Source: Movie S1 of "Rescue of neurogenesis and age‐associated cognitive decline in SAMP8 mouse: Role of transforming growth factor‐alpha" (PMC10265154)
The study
The authors give the diterpene ER272 to SAMP8 mice, a model of accelerated aging, and examine memory and the formation of new neurons in the hippocampus. In cultured cells they ask how the compound might act on TGFα, a growth factor made as a membrane-bound precursor.

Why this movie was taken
It belongs to the work on mechanism. HEK293T cells express human pro-TGFα with mCherry (red) in its N-terminal, extracellular part and eGFP (green) at its C-terminal end. Cutting off and releasing the ligand removes mCherry, lowering the mCherry/eGFP ratio. Colours show this ratio, not the raw fluorescence, on a scale from red (apparently high) through green to blue (low). Four panels: DMSO, the vehicle (top left); siRNA against PKCα plus ER272 (top right); siRNA against PKCβ plus ER272 (bottom left); ER272 alone (bottom right). 'ER' in the labels means ER272. The printed clock runs from 0 to 180 min. No scale bar is seen in the frames shown.

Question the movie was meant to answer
Does the mCherry/eGFP ratio change over time in each condition, and do the conditions differ?

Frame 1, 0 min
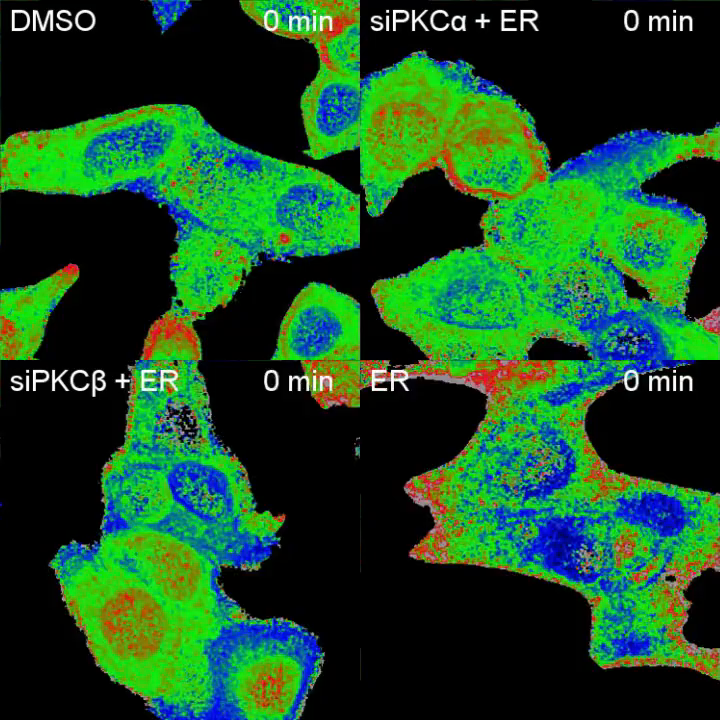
These HEK293T cells make pro-TGFα, a single-pass membrane protein that travels through the ER and Golgi to the surface with its growth-factor domain outside. In other cells, surface proteases, chiefly ADAM17, cut it beside the membrane, releasing soluble ligand that can activate EGF receptors. Here the cut would carry mCherry into the medium while eGFP stays with the cell, so shedding should lower the ratio. PKC activation is known to promote such shedding; the knockdowns ask whether PKCα or PKCβ is needed for any response to ER272.

At 0 min, most cytoplasm in the DMSO and PKCα-knockdown cells has an intermediate ratio, consistent with much of the reporter still carrying both tags, although one PKCα-knockdown cell has a low flank. PKCβ-knockdown cells start unevenly: the large cell is intermediate, but about 40% of the outer zone of the group is already low. Cells treated with ER272 alone are more mixed: high at many edges and protrusions, where intact precursor may sit at the surface, and low around and over several nuclei. One rounded high-ratio body already lies beside the central nucleus. Young protein could contribute to low internal values, since mCherry usually matures more slowly than eGFP. Nuclear ratios are low in several DMSO cells but high in some siPKCβ cells; a membrane protein should not fill the nucleus, so weak signal there probably makes them unreliable. With such uneven baselines, each cell is best judged against its own start.

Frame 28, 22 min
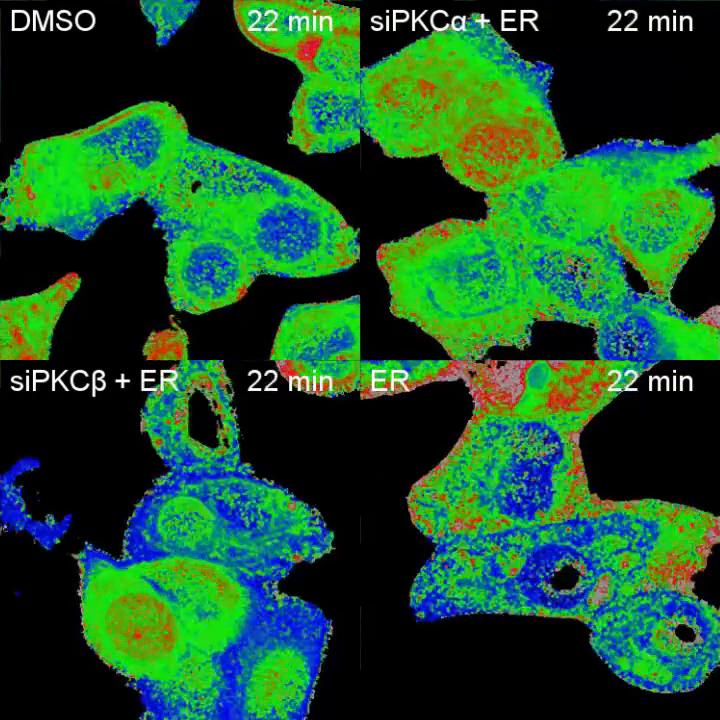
Cells given ER272 alone begin to lose the mCherry end of the reporter from part of their margin, as ligand shedding at the surface would predict. The lower cell of the central pair keeps high-ratio protrusions until about 7 min, then pulls them in, and its edge and cytoplasm end mostly low. The response is patchy: neighbouring cells keep high patches. Retraction, or uptake of surface precursor, could also remove a high-ratio edge without any cutting.

With PKCβ knocked down, the ratio also falls in the cytoplasm of the middle cells and in the lower-right cell, while the large cell beside it stays intermediate to high. PKCα-knockdown cells show no general fall, and DMSO cells move and change shape at a broadly steady ratio. This hints that the response needs PKCα more than PKCβ, but few cells are in view.

Several nuclei under ER272, with or without PKCβ knockdown, now contain blank areas, probably signal below threshold, which supports disregarding nuclear ratios.

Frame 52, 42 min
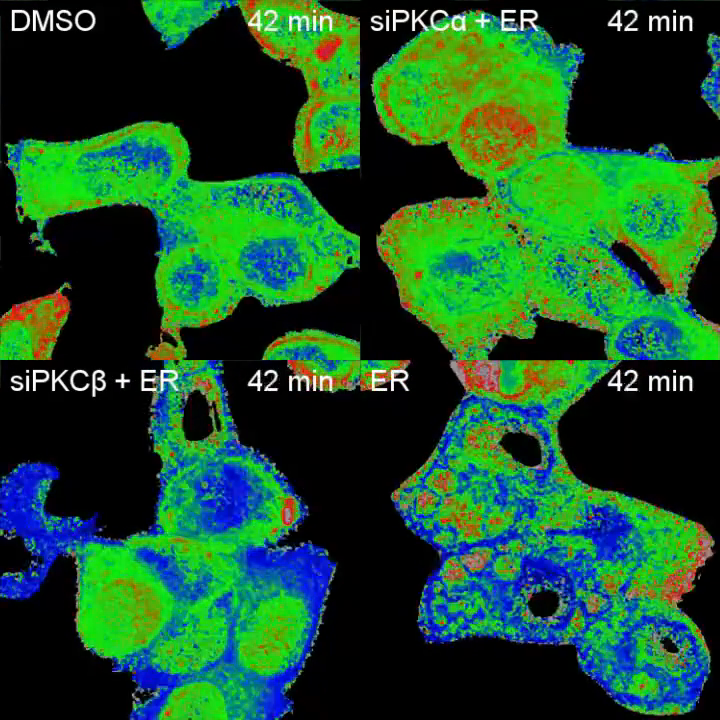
The response to ER272 alone spreads to a neighbouring cell about 20 min behind the first. The margin of the cell above the earlier responder begins to fall at about 28 min and more than half of it is low by 42 min, as expected if mCherry-tagged ligand is leaving its surface. Only about a third of its cytoplasm is low by then, so the edge leads the interior. The cell to its right keeps a high outer edge, but its cytoplasm is already moving from high to intermediate, so timing differs between cells.

Inside the responders, the rounded high-ratio bodies become numerous from about 20–25 min. They may be endosomes or lysosomes holding internalised reporter: mCherry tolerates acid and proteases better than eGFP, so a high ratio there need not mean intact precursor. Without an organelle marker this is a guess, but it means some surface loss could be uptake.

One PKCβ-knockdown cell builds a similar high-ratio spot at its tip by about 25 min and keeps it. Low margins persist in this group, without a clear further fall. PKCα-knockdown and DMSO cells stay mostly intermediate while moving, which still favours a PKCα requirement.

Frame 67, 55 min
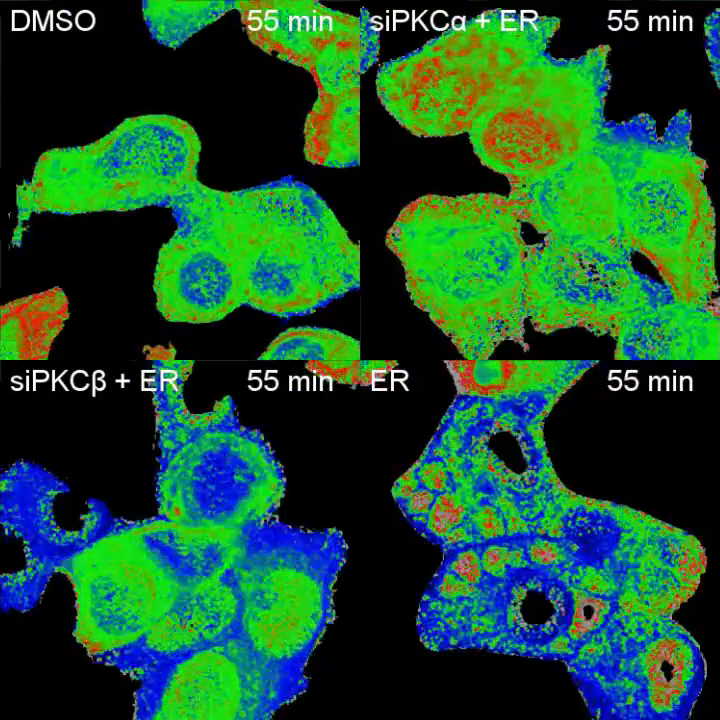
Cells given ER272 alone keep losing mCherry relative to eGFP, and the cell on the right goes further: its broad high-ratio outer edge shrinks to a smaller patch and its low-ratio cytoplasm grows from about a tenth to a quarter, consistent with continuing shedding, though the edge also pulls in.

Their rounded bodies sharpen, and one beside the central nucleus develops a blank core at about 48 min. In the lowest cell, a blank area also gains a high-ratio rim. Blank cores suggest too little signal to measure, so some bodies may be swollen vacuoles that exclude the reporter, with unreliable ratios at their rims. This weakens my reading of them as stores of internalised reporter.

PKCα-knockdown cells still show no general fall. One extends low-ratio protrusions from about 46 min, but their thinness may distort the ratio. PKCβ-knockdown margins stay low, although the tip spot I described as lasting is gone by about 53 min. One cell there rounds up around a large low centre while the other cells stay spread. DMSO cells retract and move at a steady ratio.

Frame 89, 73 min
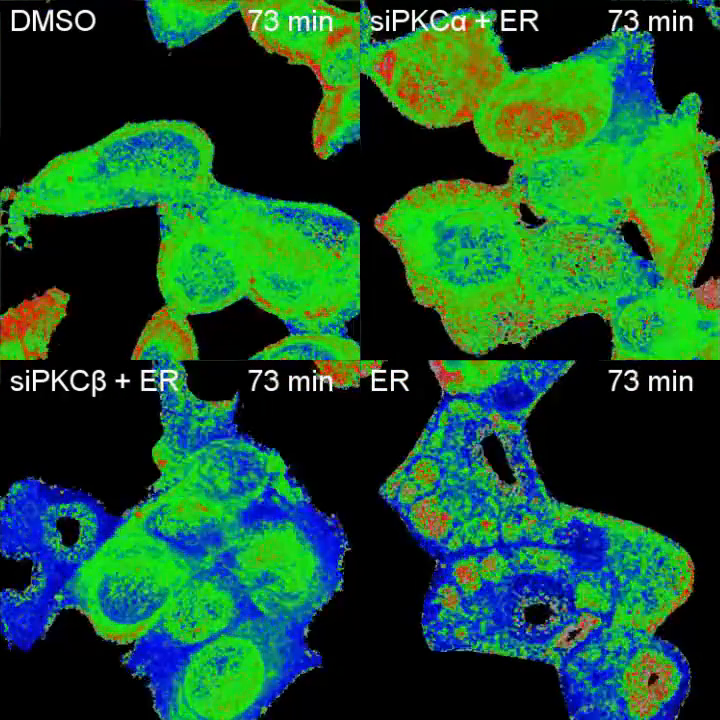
Under ER272 alone, the earliest responder seems to have reached a plateau: its cytoplasm stays mottled and about 60% low, as expected if shedding now roughly balances delivery of new precursor, or if little cleavable precursor remains. The cell above it still falls slowly, with a little under half of its cytoplasm low. A uniformly low oval also slides into view at the upper junction from about 60 min; it resembles the low-reading nuclei of the other cells, so it is probably a nucleus moving in, not a new response. The right-hand cell remains largely intermediate, with a high outer rim, so its response pauses.

The lowest cell's blank core closes by 60 min and reopens by 73 min, and the body beside the central nucleus flattens. This suggests signal hovering near threshold, or changing vacuoles.

A PKCα-knockdown cell broadens a low-ratio protrusion while its cell body stays intermediate, so thinness or local depletion remains possible. The same doubt applies to the low margins under PKCβ knockdown. There the rounded upper cell loses its large low centre and flattens onto the cluster from about 70 min, as a small bulge appears on its far side, without a clear further fall. DMSO cells elongate at a steady cytoplasmic ratio.

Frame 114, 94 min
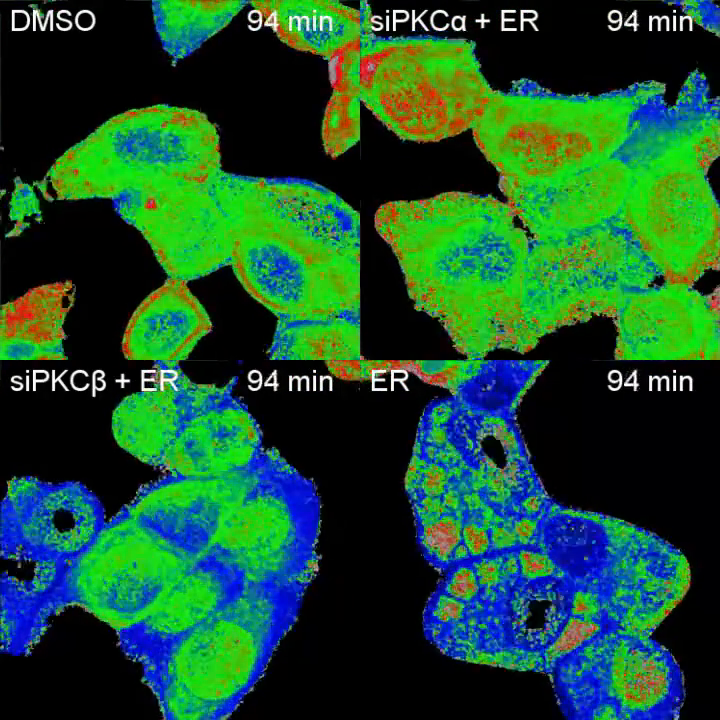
Under ER272 alone, the right-hand cell now joins more clearly: the low-ratio part of its cytoplasm doubles from about 28% to 58% and its high outer rim thins. This fits delayed shedding, with little change in the early responders' cytoplasm. Their high-ratio bodies become sharper and more tightly packed, as enlarging vacuoles or endolysosomes might. The blank cores in the lowest cell and in the body beside the central nucleus fill again, so these are not stable, reporter-free cavities.

With PKCβ knocked down, the upper part of the cluster rounds into two lobes, one growing from the small bulge. After the earlier rounding this could be division, but two overlapping cells or blebbing are also possible, since nothing here marks DNA. As they round, their low ratio becomes intermediate, supporting a thickness effect on the persistently low, flat margins.

PKCα-knockdown cells spread without a general fall. DMSO cells keep intermediate cytoplasm and some high rims, even as one withdraws its tail, leaving a detached fragment. Both suggest that movement alone does not lower the cytoplasmic ratio.

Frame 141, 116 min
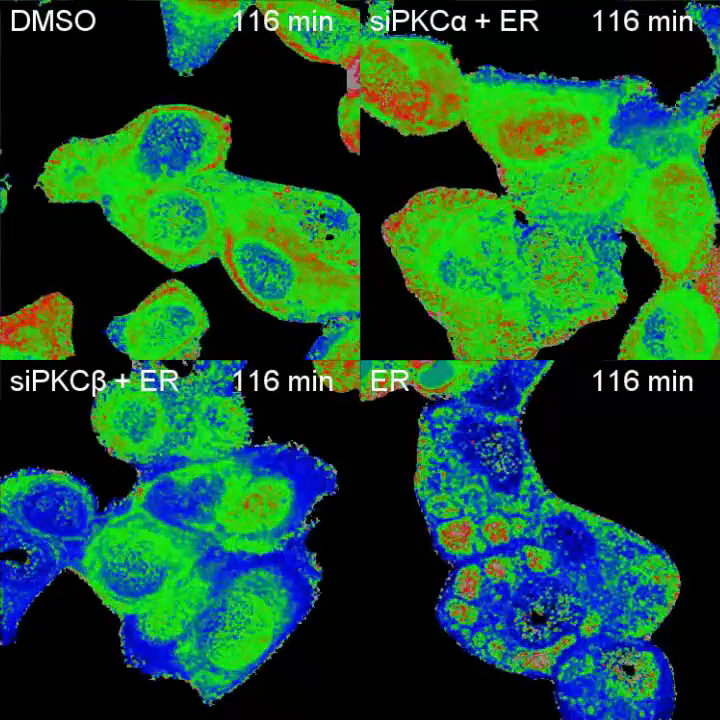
Cells given ER272 alone hold their mottled, half- to two-thirds-low cytoplasm, so the plateau continues: any further shedding is probably offset by new precursor. The right-hand cell keeps an intermediate-to-high outer edge, so its late response remains partial. Several high-ratio bodies in the upper cell fade while those in the cell below persist. The body beside the central nucleus thins and spreads along the cell's lower side, behaving more like a deformable compartment than a fixed store.

With PKCβ knocked down, the two upper lobes each gain a lower-ratio, nucleus-like centre, the left one by about 113 min. This favours two cells, possibly daughters, over blebbing. A left-hand cell's perinuclear cytoplasm rises to intermediate as its blank core fills, while flat margins stay low.

PKCα-knockdown cells move apart without a general fall. One DMSO cell loses most of its high rim at about 104 min as it changes shape and gains a small low flank, then regains part of the rim by about 116 min, with its cytoplasm still intermediate. A brief rim loss without ER272 is therefore weak evidence of shedding.

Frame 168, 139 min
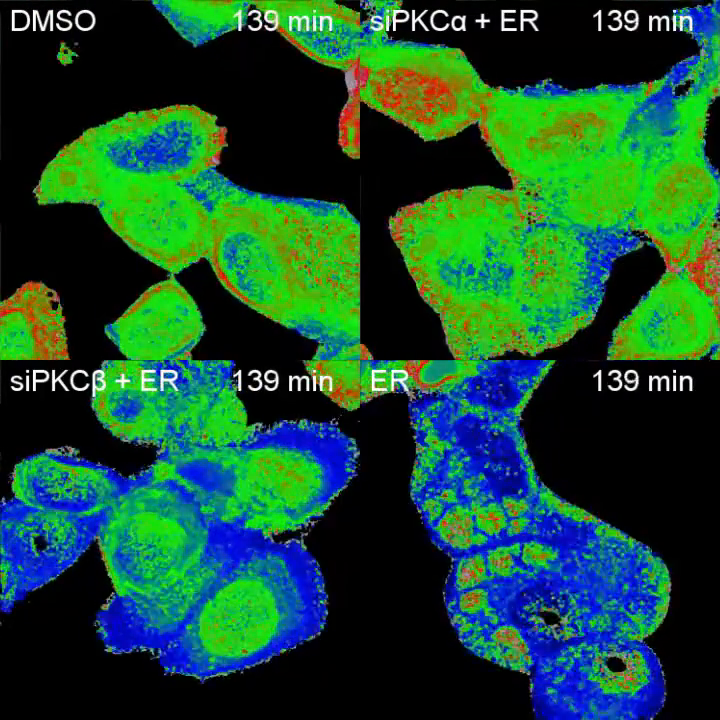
In the right-hand cell given ER272 alone, shedding probably still outpaces replacement of precursor, so the plateau is not general: its low-ratio cytoplasm grows from about 63% to 81% and its higher outer edge shrinks to a small patch. The two early responders change little. The high-ratio bodies persist in both; the spread-out one becomes compact again, more like a reshaping compartment than one being emptied.

With PKCβ knocked down, the ratio falls in two cells: the central cell's perinuclear cytoplasm and its border with the lower-right cell go down from about 130 min, and the latter's low margin broadens even as it withdraws its tail. Flattening may contribute, but a fall beyond the thin edges would also fit real mCherry loss and little need for PKCβ. It is not a group-wide change, since the low share of all the cells together stays near one half. The upper lobes' nucleus-like centres fade and only the left returns, weakening my case for two cells.

PKCα-knockdown cells show low ratios mainly at thin edges, and DMSO cytoplasm stays intermediate as cells change shape, so the contrast supporting PKCα persists.

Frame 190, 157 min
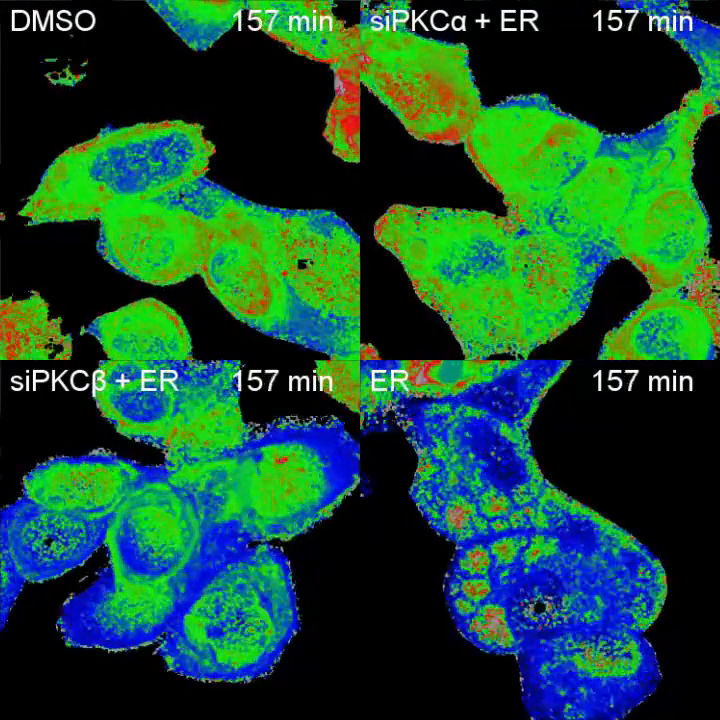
Cells given ER272 alone stay mostly low and hardly change, so the reporter pool seems close to balance again. The right-hand cell levels off at a little over four-fifths low, with intermediate patches only along its edge, as expected if shedding no longer outpaces delivery of new precursor or little cleavable precursor remains. High-ratio bodies persist in the lower responder but shrink or break up in the upper cell, while the lowest cell's blank core fills by about 145 min.

With PKCβ knocked down, the lower-right cell draws in, and from about 151 min its perinuclear cytoplasm begins to rise to intermediate as its low margin narrows. Its low ratio may therefore have been partly flattening, although low margins persist across the group and the central cell does not recover.

PKCα-knockdown cells contract and separate with intermediate cytoplasm, and their low-ratio protrusion shrinks as it withdraws. DMSO cells also gain a low, probably thin, flank without ER272. Cell bodies therefore offer the safer comparison, and they still favour a PKCα requirement.

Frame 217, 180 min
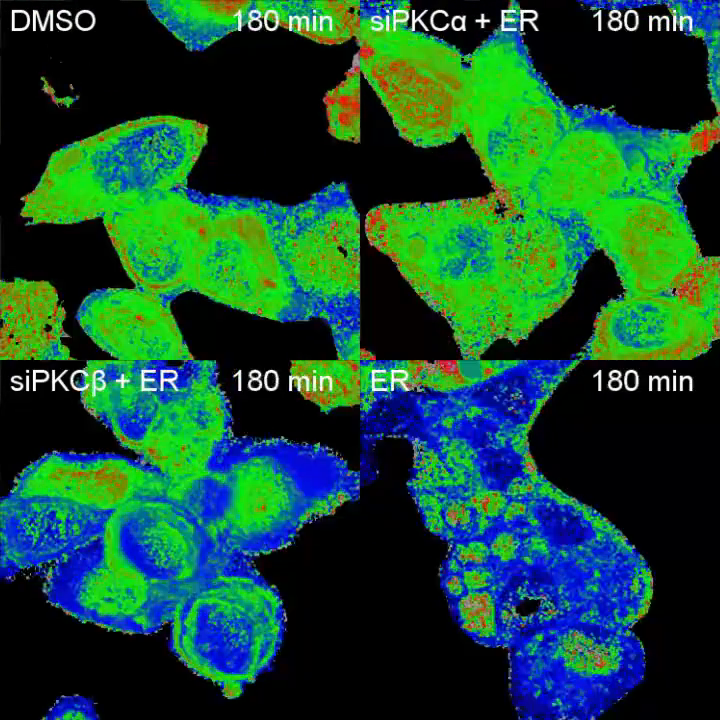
Cells given ER272 alone end the three hours with mostly low-ratio cytoplasm, as expected if much of their surface pro-TGFα has lost its mCherry end. The right-hand cell is lowest, while the upper cell stays near half low, so the cells settle at different levels. High-ratio bodies remain but are fewer and weaker, so some tagged reporter may still be internalised, while the blank area in the lower responder closes by about 168 min and reopens larger.

With PKCβ knocked down, the lower-right cell rounds further: its low margin narrows and its cytoplasm becomes an intermediate ring around a low, unreliable centre. The upper-right cell's low margin instead broadens inward as its intermediate region shrinks, so loss of mCherry, flattening or both remain possible. Both upper lobes show a nucleus-like centre again at about 174 min, which supports two cells.

PKCα-knockdown and DMSO cell bodies stay intermediate despite moving, with low ratios mainly in thin zones. The final contrast fits ER272-driven shedding that needs PKCα more than PKCβ, but so few cells cannot prove it; measuring released TGFα would test it directly.

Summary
HEK293T cells make pro-TGFα and carry it to their surface. Proteolytic shedding there, known from other cells to depend mainly on ADAM17 and to be promoted by PKC (PMC3046143), would release the mCherry-tagged end and leave eGFP with the cell. In earlier work with an mCherry-TGFα-GFP reporter, ER272 lowered the ratio, PKC inhibitors blocked this, and release of mCherry into the medium was measured (PMC8115324).

With ER272 alone, cells start with high-ratio edges and mixed interiors. One margin is mostly low by 22 min and a neighbour's by 42 min, ahead of its interior. The right-hand cell goes from high to intermediate by 55 min and becomes mostly low between 73 and 139 min. The low-ratio share of all the cells rises from about 31% to 76%, mostly before 140 min. The earliest responder levels off near 60%, as if shedding and delivery of new precursor balance.

With PKCβ knocked down, the low share rises from 27% to 44% in the first 22 min and stays near one half after about 60 min; perinuclear cytoplasm varies and partly follows cell shape. PKCα-knockdown and DMSO cell bodies stay intermediate throughout, despite moving and retracting. ER272 therefore probably drives shedding through PKCα, although the movie shows neither the protease nor PKC activity.

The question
Partly. The ratio falls clearly with ER272 alone (compare 0, 42, 139 and 180 min) and does not fall with DMSO. PKCα-knockdown cells resemble DMSO cells; if anything both drift slightly upward over the first hour. PKCβ-knockdown cells show an intermediate, uneven fall, clearest in the first 22 min, but many margins were already low at 0 min, a low cell spreads into view and thin regions tend to read low. The conditions therefore differ, favouring a need for PKCα over PKCβ.

The movie alone cannot prove shedding: uptake, cell thickness and weak signal also affect the ratio. Few cells, uneven baselines and no control-siRNA group limit the comparison. Quantified replicates, an ADAM17 inhibitor and TGFα release measured after each knockdown would settle it.

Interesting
1. High-ratio bodies accumulate in cells given ER272 alone: one is present at 0 min, they are numerous from about 20 min, and they are fewer and weaker by 180 min. Similar clusters are not evident with DMSO or PKCα knockdown. They may be endolysosomes or macropinosomes holding internalised reporter, or vacuoles formed under stress; a phorbol ester that activates PKC is known to stimulate macropinocytosis (PMC10615368). Their presence is fairly certain, their identity is not. LAMP1 or Rab markers, dextran uptake and a protease-resistant pro-TGFα would help.

2. Neighbouring ER272-treated cells respond about 20 min to more than an hour apart, and in the second cell the margin falls before the interior. Reporter level, surface delivery or PKCα activity may vary between cells. I am moderately sure of the delay, since overlap and shape change interfere. A PKC activity sensor and a surface label in the same cells would test this.

3. Under PKCβ knockdown, low ratios concentrate in flat margins, and cytoplasm rises as some cells round (94, 157–180 min). Shedding may be local to the edge, or the low values may reflect thinness. I lean toward a mixture, with low confidence. Confocal sections, a volume dye and an uncleavable reporter could separate them.

